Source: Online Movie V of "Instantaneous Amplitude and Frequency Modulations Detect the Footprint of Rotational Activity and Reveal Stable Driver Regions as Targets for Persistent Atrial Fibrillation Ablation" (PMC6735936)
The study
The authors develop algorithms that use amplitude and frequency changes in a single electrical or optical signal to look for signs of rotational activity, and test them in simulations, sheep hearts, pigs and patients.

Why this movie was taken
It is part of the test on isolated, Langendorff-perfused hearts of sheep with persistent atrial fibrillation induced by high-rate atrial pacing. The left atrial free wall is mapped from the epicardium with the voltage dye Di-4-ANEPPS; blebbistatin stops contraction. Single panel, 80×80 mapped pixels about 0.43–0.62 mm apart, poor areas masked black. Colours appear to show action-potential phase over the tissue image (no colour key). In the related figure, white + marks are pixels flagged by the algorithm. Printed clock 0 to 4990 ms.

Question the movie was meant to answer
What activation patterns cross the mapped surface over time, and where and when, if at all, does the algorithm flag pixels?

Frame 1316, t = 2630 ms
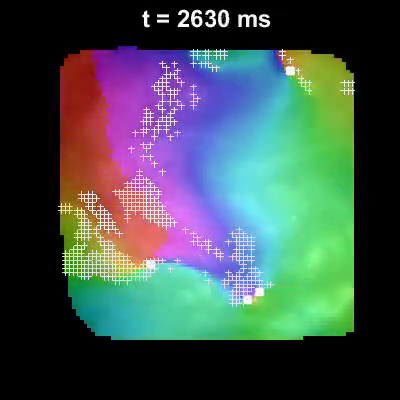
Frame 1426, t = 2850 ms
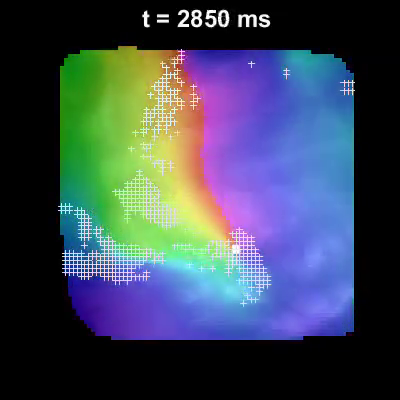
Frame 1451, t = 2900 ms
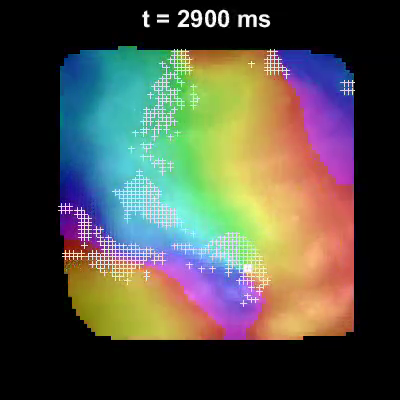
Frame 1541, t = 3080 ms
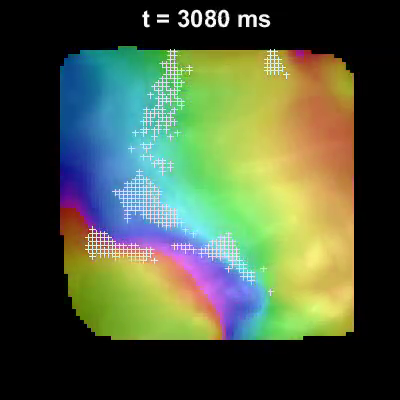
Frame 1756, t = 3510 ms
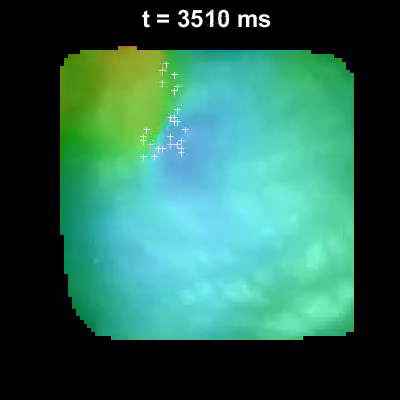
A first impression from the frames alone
Unequal cycle lengths around the climbing pivot match a Doppler shift from its drift. From my notes: the pivot climbs about 10-14 mm between 3140 and 3460 ms (about 0.03-0.04 m/s), while upper-left myocytes cycle at about 160-170 ms and the rest nearer 190 ms. Established: a moving source shortens periods ahead of it and lengthens them behind. Inference: with conduction of about 0.3-0.4 m/s the expected shift is roughly 10%, so one circuit of about 175 ms would give about 160 and 190 ms. Two independent drivers are then unnecessary for this split. Few cycles are available and phase-derived intervals are coarse, so agreement could be accidental.

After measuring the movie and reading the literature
Drifting rotor: rate split mostly sideways, not Doppler
While a rotating wave's pivot crept up the left side of one fibrillating sheep atrium, one corner really did beat faster than the rest, but the fast and slow zones lay mostly on the two sides of the pivot's path, so a Doppler shift can be at most a smaller part of the explanation.

The movie is Online Movie VI, sheep 2. Between 3100 and 3180 ms the pivot sweeps about 26 mm leftward at 0.33 m/s. It then creeps 10-12 mm upward at about 0.04 m/s and vanishes near 3470 ms close to an opposite-handed pivot on the same line.

The rate split is real in this one event of about two cycles. Upper-left tissue activates every 150-176 ms while centre, right and lower-left tissue cycles at 181-201 ms; period maps give 163 against about 185 ms. Two phase levels agree.

Voltage, the endocardium and any intervention are unavailable, so cause is untested. What can be tested is direction. Doppler predicts short periods ahead of the pivot and long ones behind. Over the whole climb ahead and behind read 178 and 174 ms while the two sides read 184 and 166 ms. Change in distance explains none of the phase advance; change in angle about the pivot explains 0.24-0.39. A synthetic Doppler spiral on the same track is readily detected by this test. The period map's sharp edge follows the pivot's path.

A finer check went partly against this reading. In 20 overlapping windows of 160-200 ms, the distance term has the Doppler sign in all 20 and in mid-climb nears the size expected at 0.7 m/s, with R2 up to 0.24. Angle still explains more in 19 of 20, or 16 of 20 when only tissue beyond about 12 mm is used. So a Doppler part is probable, but it is the smaller one.

The slow side also needs no receding source. The whole wall lengthens from about 170 to 190 ms near 3200 ms and stays long after the pivot is gone. Upper left remains somewhat faster until about 4100 ms, mostly without a pivot in view, so another input or a changed approach may contribute.

Across 36 drift windows in four movies the Doppler direction is near chance (17/36; behind slower in 20/34), whereas the sideways term has its expected sign in 31/36, or 26/36 far from pivots, against 55% by mismatched timing. But angle beats distance in only 22/36 and in 3/8 in Movie V, and windows share rotors.

I infer a sideways phase slip plus global slowing with a minor Doppler part. The sideways effect is largely geometric. The source paper already assumes Doppler shift from drifting rotors; its figures of this movie show other times and other pixels. Interest is low.

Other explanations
1. Fore-aft Doppler as the main cause (about 20%; as a minor contributor, probable). For: slope sign in 20/20 overlapping windows and near-expected size in mid-climb; first 180 ms, ahead 165-167 vs behind 175 ms; lower-left to upper-left delay shrank 75, 62, 48, 23, 12 ms between beats at 3051 and 3800 ms, although the last two beats are after the pivot was lost. Against: slope is about 0 over the full climb; angle explains more in 19/20 windows; slow tissue lies right-ahead; rotated fake tracks gave larger distance R2 (up to 0.34) than the real one; median apparent wave speed is 0.7 m/s (inflated by collisions), so the reader's 10% shift would be about 5%; pooled windows 17/36 and 20/34.
2. A lasting rate difference, separate input or boundary block (about 15%, may coexist). For: upper left is still about 2-18 ms faster in 250-ms windows from 3400 to 4100 ms, mostly with no pivot in view. Against: gone or reversed by about 4200-4600 ms; a changing wave approach could do it. An unseen endocardial or off-field source is not excluded.
3. Artefact of colour decoding, 10-ms sampling or Hilbert phase (under 5% for the split). Two phase levels and region averages agree; tissue within about 6-7 mm of pivots was excluded from fits.

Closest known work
Nearest opened: PMC6735936 (source; passages, figures, supplement). Same: Doppler rise proposed for drifting rotors in general, same movie. Differs: single-pixel trends, no ahead/behind or left/right test. Left as new: only the directional measurement in this episode and the pooled counts.
PMC4850202 (opened, search for Doppler/precess only): rotors precess over 1-2 cm2; no period map.
PMC5561252 (spiral drift theory), PMC4766081 and PMC4234245 (simulated rotors, frequency or entropy): search hits only, not opened. Classical reports of Doppler shift in drifting cardiac spirals are known from memory and from the source's citation, not checked. Seven searches gave no direct measurement of a lateral period split; absence from these searches is weak evidence.

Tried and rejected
Distance regression on real, rotated and synthetic tracks. Adding the opposite-handed partner: angle R2 rose, distance stayed about 0. Dropping tissue within about 12 mm, mismatched-time null, and sliding windows: the sideways sign survives but weaker (26/36), and sliding windows revealed a Doppler-like component, so my earlier 'not supported' was changed to 'partly supported'. Individual windows point either way: Movie V 1130 ms is strongly Doppler-like (distance R2 0.67), Movie V 2285 ms the opposite. The 2950-3100 ms window implies 0.44 m/s but lasts under one cycle. Pooled R2 is low (median near-field 0.16 angle, 0.05 distance).

